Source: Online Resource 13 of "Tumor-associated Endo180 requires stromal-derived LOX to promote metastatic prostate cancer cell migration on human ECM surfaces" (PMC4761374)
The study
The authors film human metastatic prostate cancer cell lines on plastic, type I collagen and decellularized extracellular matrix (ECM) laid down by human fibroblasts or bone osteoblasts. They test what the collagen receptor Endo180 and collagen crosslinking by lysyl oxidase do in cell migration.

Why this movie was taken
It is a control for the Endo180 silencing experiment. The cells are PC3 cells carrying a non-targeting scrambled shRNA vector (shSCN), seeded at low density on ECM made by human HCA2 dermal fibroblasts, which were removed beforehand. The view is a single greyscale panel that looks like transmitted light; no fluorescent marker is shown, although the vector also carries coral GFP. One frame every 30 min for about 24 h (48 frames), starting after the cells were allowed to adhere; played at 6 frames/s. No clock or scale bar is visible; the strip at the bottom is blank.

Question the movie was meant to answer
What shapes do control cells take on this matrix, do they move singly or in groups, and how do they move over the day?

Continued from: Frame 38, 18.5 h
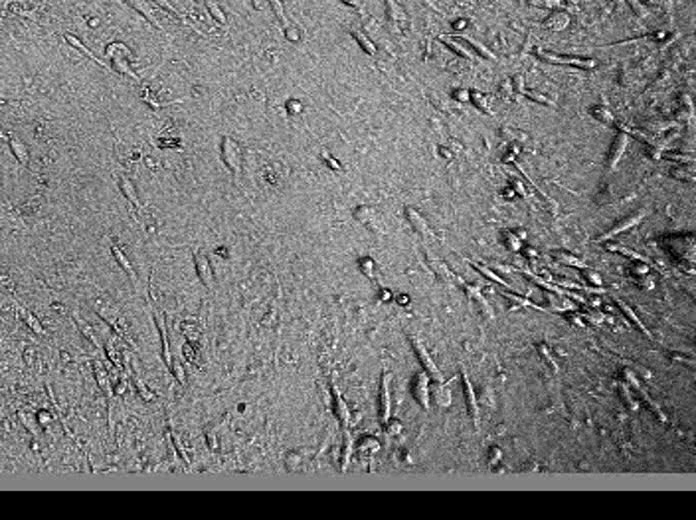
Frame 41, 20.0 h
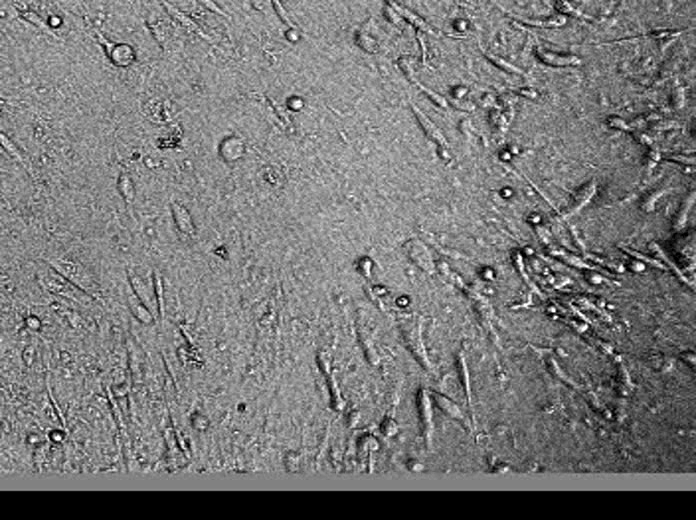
The PC3 cells now show sustained migration across the common axis. In the close-up, two similarly slanted spindles travel in opposite directions: the upper glides down, then shortens and curves as it reaches a neighbour's long process by 20.0 h, while the lower lengthens at 19.0 h and then moves up. This favours differently oriented matrix there, and corrects my view that off-axis elongation is always short-lived.

On the old file's axis, the compact body advances steadily to the stationary round cell and by 20.0 h extends thinly alongside it, so a rounded cell need not block the track.

Toward the upper left, a spindle beside a broad cell probably contracts and withdraws up its axis, ending round. The broad cell becomes a large round body still holding a process, and a flat cell below it also rounds. Mitotic entry is possible for both, but neither splits. Two round cells in the close-up separate by 19.0 h without respreading; their relationship is unclear.

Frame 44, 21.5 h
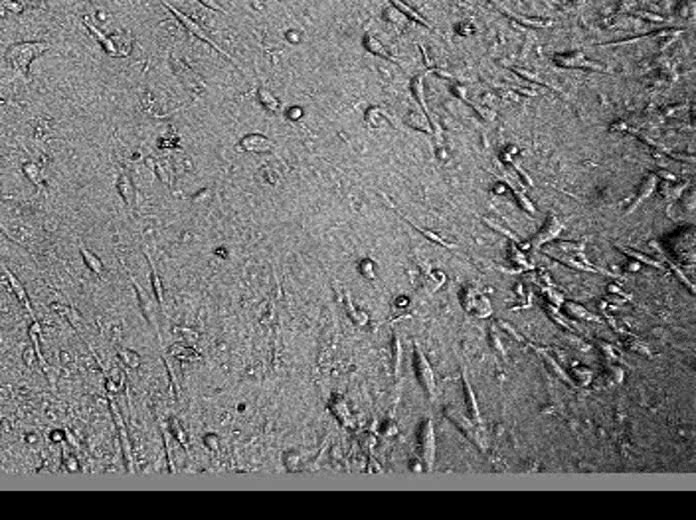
The PC3 cells regain grip after rounding. Toward the upper left, the broad process-bearing cell flattens by 21.0 h and the large round cell below it becomes a flat oval that shifts slightly. Neither divides, so the mitotic entry I suggested now looks unlikely; their rounding was probably temporary loss of spreading.

In the close-up, the cell crossing the common axis straightens and advances at 20.5 h, then gathers into a compact body that keeps moving the same way, further evidence for differently oriented matrix there. Above it, a long, straight process shortens between 21.0 and 21.5 h back toward its near-stationary origin. Here the tip probably lost its hold, so extending a process does not guarantee that the body follows.

Nearer the centre, part of a line of cells collapses into a large, ragged round body, by contraction or early damage. Lower down, several spindles glide the same way, yet stationary round cells nearby argue against drift.

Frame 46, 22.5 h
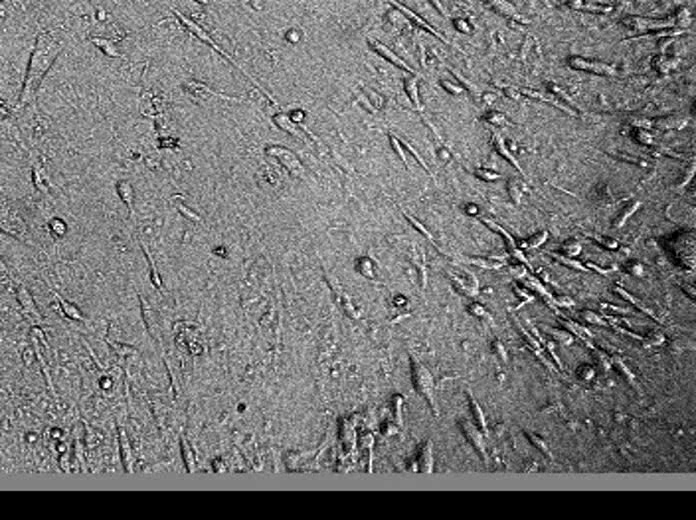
The PC3 cells swing back toward elongation in the dense region. In the close-up, crowded compact bodies give way by 22.5 h to parallel spindles on the common axis, probably because protrusions regain grip on the same aligned matrix. The large ragged body beside them flattens, and a smaller round cell appears just below it. This makes reversible contraction of overlapping cells more likely than early damage, though division is not excluded.

Toward the upper left, a long spindle advances and sends a thin process down its axis to the cell beside a stationary round one. That cell stretches along the same line, so another tip-to-tip contact forms on shared guidance. By contrast, a spindle at the far left shortens to an oval, then rounds up while travelling more than its own length up its axis, so losing spread shape again does not stop movement. Above it, a flat cell elongates steeply across the common axis, suggesting differently oriented grip there too.

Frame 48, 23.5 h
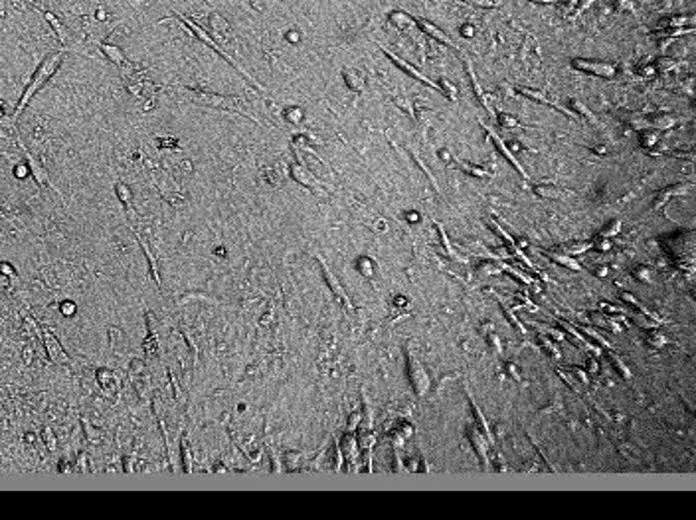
The PC3 cells finish the day still moving individually, out of step, and along more than one local axis. In the close-up, a spindle slanted across the common axis lengthens and glides down to a round cell by 23.0 h, then shortens beside it. The faint beaded line beside its path has been there since the first frame, so this cell did not leave it as a retraction fibre; it is probably matrix or old residue, and renewed travel on this slant again favours differently oriented guidance. At the far left, the steep cross-axis cell also tightens into a distinct spindle.

The rounded cell there moves about four diameters upward in the last hour without respreading, nearly along the axis of the neighbouring spindles, while other round cells nearby stay put. It probably still follows the matrix with weak grip, although loose attachment remains possible. Below it, a spindle rounds up in place, so rounding does not predict speed.

Toward the upper left, the cell beside the stationary round one contracts by 23.0 h, then sends out a new process, ending the tip-to-tip contact. In the dense region, some spindles persist as others become compact. This gives a baseline of reversible gripping and brief contacts, but cannot show Endo180's contribution without the silenced cells.

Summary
PC3 cells moved by gripping a fibroblast-made matrix, stretching along it, then contracting and releasing. Integrin adhesion and actomyosin probably drive this cycle, though neither is visible here. From 0 h, neighbouring cells shared an axis that differed between regions. Where cells were sparse, the fine static texture lay within about 15° of the nearby cells' axis (24° expected by chance), which supports contact guidance although single fibres are not resolved.

Spindles repeatedly gathered into compact bodies farther along their axis, clearly at 11.0–11.5 h and 16.5–17.5 h. Shape changes often finished within 30 min. Many rounded cells respread without dividing, while others divided: almost certainly in the upper middle at 8.5 h and 12.0 h, with daughters respread along the axis by 10.5 h and 13.5 h.

Cells converged into files by 5.5 h and 15.5 h; the second broke apart within an hour. Off-axis elongation was brief at first, but at 18.5–23.5 h cells travelled along a second slant, near a beaded line present since 0 h. Dense-region cells swung between compact and elongated, and at 23.5 h cells were still out of step.

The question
The movie answers this partly. Control cells switch among long spindles, teardrops, compact ovals and round bodies; spindles and teardrops are present at 0 h and spindles at 23.5 h, with round cells throughout. At least one round body never moved or divided all day and may be dead. Cells move mainly as individuals. Pairs and files form, but members come from opposite directions and part (5.5, 11.5, 15.5–16.5 h); one early upper-middle pair lasted for hours. Cells advance by extension and contraction along a local axis, in either direction, with pauses and reversals (18.5 h).

Shape and mode are clear in sparse areas, but overlap hides identities in the dense region. Speed needs tracking and a scale. In the companion movies, local alignment (0 none, 1 complete) is 0.38 here, 0.45 in Endo180-silenced cells on this matrix and 0.15 in PC3 cells on plastic. With one movie each, this suggests that the matrix aligns the cells and that silencing does not abolish it. Endo180 is known to promote Rho-ROCK contractile signalling and tail retraction (PMC9033714), so its effect on the release step needs direct comparison.

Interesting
Rounded cells can migrate. At the far left, one moved about four diameters in an hour (22.5–23.5 h), nearly along the neighbouring cells' axis, while other round cells nearby stayed put. This could be a low-adhesion, contractile mode. Confidence is moderate, because loose attachment could look similar. Live actin and paxillin imaging, ROCK inhibition and a gentle wash would help separate them.

Daughters realign quickly. Two sister pairs respread along the shared axis within about 1.5–2 h, and the first pair then left in opposite directions (11.5 h). The matrix may restore polarity, or retraction fibres may, as they guide daughters back into the mother's footprint in other cells (PMC7614879). Confidence is moderate with two pairs. Imaging adhesions through mitosis on aligned and random matrices would test this.

Cells may move the matrix. A bent strand that had not moved from 7.5 to 11.0 h shifted as a spindle reached it (11.5–12.0 h), and stood bare again from about 19 h. It could be a fibre or cell residue; confidence is low with one strand. Fluorescent collagen or fibronectin would show whether cells pull it.

